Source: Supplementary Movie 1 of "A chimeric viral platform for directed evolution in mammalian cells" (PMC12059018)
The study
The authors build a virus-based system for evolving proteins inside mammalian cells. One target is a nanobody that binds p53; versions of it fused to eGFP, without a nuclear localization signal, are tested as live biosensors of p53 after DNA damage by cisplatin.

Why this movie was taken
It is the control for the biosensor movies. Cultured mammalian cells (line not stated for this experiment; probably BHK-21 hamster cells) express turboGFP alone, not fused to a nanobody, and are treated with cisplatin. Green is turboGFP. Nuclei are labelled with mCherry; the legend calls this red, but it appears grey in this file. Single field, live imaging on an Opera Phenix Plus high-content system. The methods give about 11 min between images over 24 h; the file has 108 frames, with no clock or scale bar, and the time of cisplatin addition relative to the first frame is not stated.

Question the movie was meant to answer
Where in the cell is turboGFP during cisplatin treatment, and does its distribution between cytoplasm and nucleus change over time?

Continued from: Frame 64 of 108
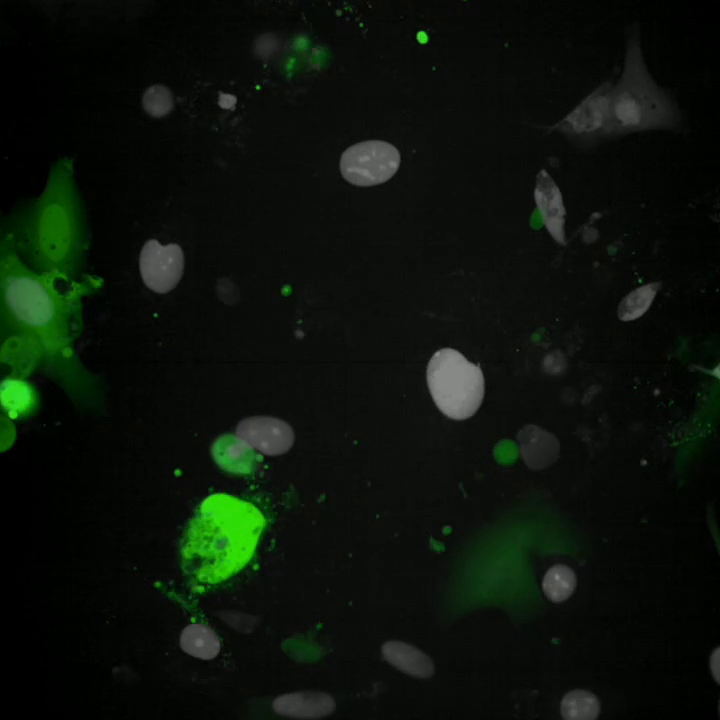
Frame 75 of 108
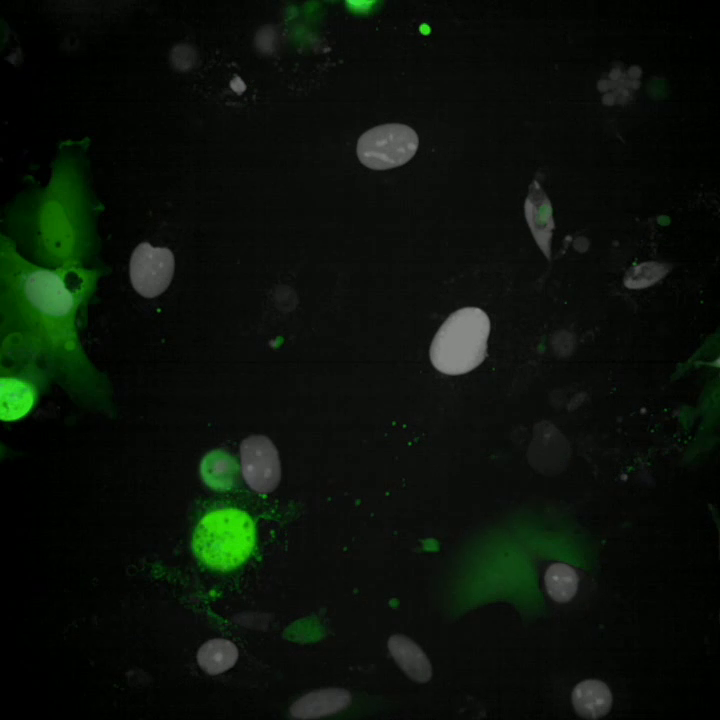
The broad turboGFP cell completes its slow rounding, probably as contractile tension outlasts its adhesions. Over about 75 min its angular, foamy body becomes nearly circular, then stays that way; its vacuoles end up as small, scattered turboGFP-free spots. A halo of turboGFP specks around it marks its former footprint, consistent with membrane left on retraction fibres. TurboGFP remains bright, so lysis is not evident, but the cell's fate is still open.

Meanwhile a spread cell with cytoplasmic as well as nuclear mCherry, and no visible turboGFP, collapses within about 20 min into a rosette of mCherry-filled lobes, probably apoptosis. Visible turboGFP expression is therefore not required for this kind of collapse.

The nucleus beside the small round turboGFP cell turns about a quarter-turn. As it turns it dims by about a fifth for one image, while a fan of mCherry lights up its cell's cytoplasm and clears within about 20 min. The very bright nucleus does not dim, so a brief envelope rupture and repair is likely.

In the left-hand pair, the ring-like fold persists as a turboGFP-free hole for about two hours, too long for a typical macropinocytic cup; a vacuole or intercellular gap is likelier. The polygonal cell's modest nuclear turboGFP is unchanged.

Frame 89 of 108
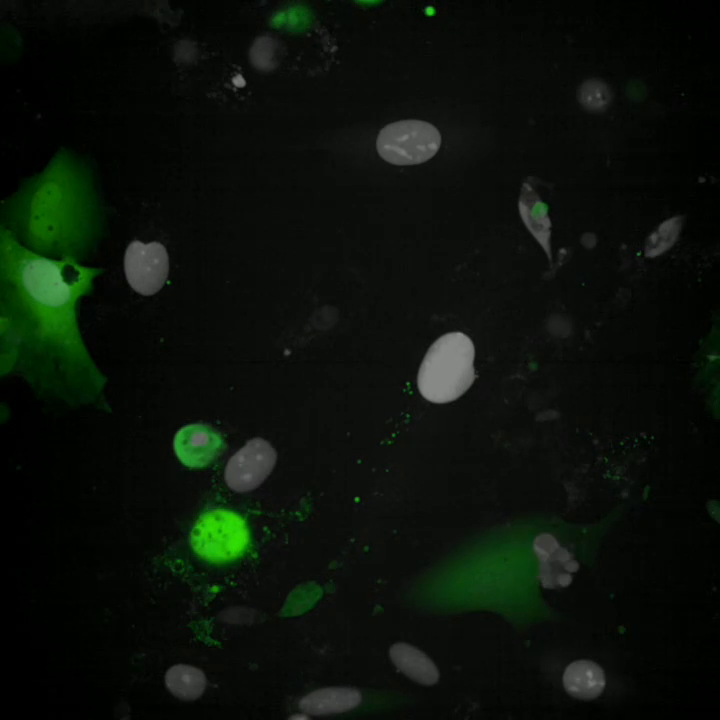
A turboGFP-negative cell beside the faint, broad turboGFP cell starts to bleb violently, probably entering apoptosis. Small mCherry-containing blebs come and go around its smooth, round nucleus for about an hour, then over the last 30 min mCherry spreads into a cluster of lobes, implying loss of nuclear confinement. The earlier mCherry rosette moves on: its lobes become fewer and larger, and within about 75 min of the start they give way to one sphere, later with bright internal specks. Ballooning or bleb retraction could both explain this.

Another turboGFP-negative cell leaks and recovers without dying. The nucleus beside the small round turboGFP cell loses about 40% of its mCherry brightness within one interval as a fan of cytoplasm lights up; about 20 min later the nucleus is bright and the fan is fading. This is the clearest envelope rupture and repair so far. In the small round cell itself, mCherry gathers into a compact, bright patch, as if nuclear confinement were returning.

The rounded broad cell stays bright, while its many small vacuoles give way to fewer, larger ones. The faint, broad cell stretches into a polarised spindle, so it remains motile.

In the left-hand pair, turboGFP stays in both nucleus and cytoplasm. Neighbouring collapses therefore cause no visible turboGFP shift in these survivors.

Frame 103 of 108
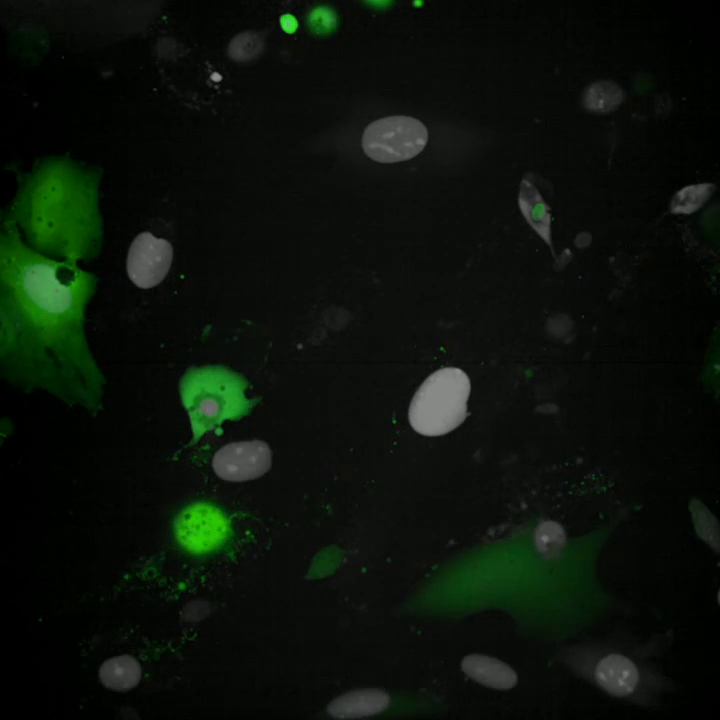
The small, round turboGFP cell beside the migrating nucleus rebuilds its attachment and spreads. It is the formerly spindle-shaped cell, which collapsed into blebs and has stayed rounded beside that nucleus for about 13.5 h, so even the first collapse was reversible and my suspicion of apoptosis there needs revising: either it never completed the programme, or it recovered. Within about 20 min it puts out a short protrusion, and over the next two hours or so it widens into a polygon with a broad lamella and a trailing point, probably through actin-driven extension and new adhesions. Its mCherry patch remains about a fifth of the nucleus's former area. TurboGFP is nearly absent from the patch and dimmer in a ring around it, whereas before the collapse it filled the nucleus; a shrunken, condensed nucleus may now exclude it.

The blebbing turboGFP-negative cell loses its lobes within about 20 min. Its mCherry then gathers into an oval and finally a compact, round body, so my apoptosis reading is now uncertain: recovery and ballooning both fit.

The brightest round cell neither respreads nor visibly leaks. In the left-hand pair, the upper cell shortens and brightens overall, with little change in the contrast between its central oval and cytoplasm. No consistent shift into nuclei appears.

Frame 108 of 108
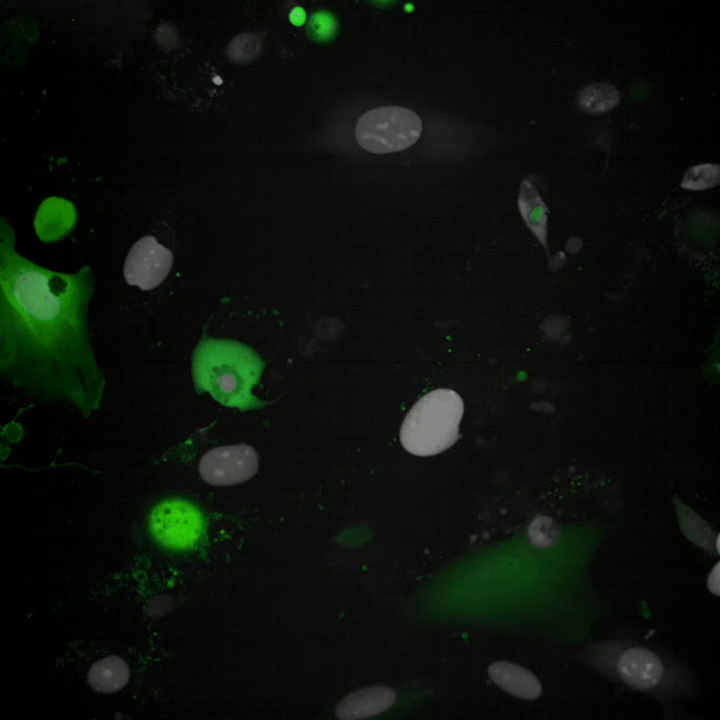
The upper turboGFP cell of the left-hand pair loses its hold and contracts, so its earlier shortening may have been the start of detachment. It stays spread for about 20 min, becomes a cluster of blebs within the next interval, and two intervals later is one smooth, rounded body, with turboGFP specks left at its former margin. As the broad cell showed, bleb retraction and apoptotic ballooning both remain possible. TurboGFP is still retained, and no clear nuclear shift preceded the collapse.

The lower cell stays spread, and its turboGFP-free hole persists inside it without the neighbour, so the intercellular gap I suggested is ruled out; a vacuole is likelier.

The respread cell now migrates: it pushes out a lobe, then releases its trailing point and moves away from the nearby nucleus, leaving specks and a thin strand.

Across the movie, turboGFP shows no consistent cytoplasm-to-nucleus shift through blebbing, rounding or respreading. The control thus suggests these changes alone do not mimic a biosensor's nuclear response, though p53 itself was not imaged.

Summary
TurboGFP is a soluble reporter that fills the accessible space of these cells, while mCherry mostly marks nuclei. At 11 min per frame, the file covers about 19.6 h. Several nuclei briefly lose mCherry into the cytoplasm and regain it: two at about 0.4–0.6 h, one of them repeatedly until about 1.3 h, another at about 5 h, and a fourth at about 13 and 15.6 h. Several turboGFP cells contract suddenly and bleb between about 2.8 and 6.2 h; some become smooth spheres that still hold turboGFP. Cells without visible turboGFP also collapse or bleb, so visible turboGFP is not required.

Collapse is not always final. The first cell to collapse, the spindle-shaped one at 2.8 h, stays rounded for about 13.5 h, then respreads by about 18.7 h and migrates. The broad cell blebs at about 9.2 h, partly recovers by 10.3 h, then slowly rounds by about 13.6 h and stays bright. One small body does lose its turboGFP while keeping compact mCherry, as expected of a dead remnant. Other survivors keep migrating and reshaping. Cisplatin is a plausible cause of the collapses, but its addition time is unknown and the movie has no untreated cells.

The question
TurboGFP occupies both nucleus and cytoplasm in most cells where these can be separated, and shows no consistent shift into the nucleus. Frame 1 shows it over the mCherry nucleus of the spindle-shaped cell and in the surrounding cytoplasm. The lower left-hand cell keeps a stable brightness ratio between the two from about frame 50 to the end. The polygonal cell keeps a brighter central oval until it collapses, but that oval has no clear mCherry and is taken as the nucleus by shape.

Two cells complicate this. In a small cell a dim central oval evens out as the cell rounds (frames 1–8), which could be entry into a nucleus or a thickness effect. In the spindle-shaped cell after it respreads (frames 95–108), the shrunken mCherry patch contains little turboGFP, a change toward exclusion, opposite to a p53 biosensor's expected nuclear gain.

The movie answers the question partly. Few cells can be followed throughout, and thickness, overlap and blebbing obscure ratios. Small or slow shifts need unprocessed images, and p53 was not imaged.

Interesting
A cell can bleb, stay round for about 13.5 h and then respread and migrate (frames 16–108). This could be recovery from early apoptosis, known elsewhere as anastasis (PMC5655817), or contraction after adhesion loss. I am confident that it is the same cell, because it stays in view beside one nucleus, but unsure of the cause. A live caspase-3 reporter, a membrane-integrity dye and ROCK or caspase inhibitors would separate these.

Nuclear mCherry repeatedly spreads into the cytoplasm and returns without visible mitosis (frames 3–11, 28–31, 72–74 and 86–88). This suggests transient envelope rupture and repair, which might expose DNA to further damage. My confidence is fairly high, because nearby nuclei keep their brightness while the leaking cell's cytoplasm lights up. Whether cisplatin matters is unknown. A cGAS or BAF reporter imaged in z-stacks with and without cisplatin would test it.

Some turboGFP cells carry large, persistent turboGFP-free spaces (frames 40, 64 and 108). They are probably vacuoles, perhaps fed by macropinocytosis or reflecting drug or viral stress. I am fairly sure turboGFP is excluded, but their origin is a guess. Fluorescent dextran uptake, LAMP1 labelling and untreated or uninfected controls would test these options.

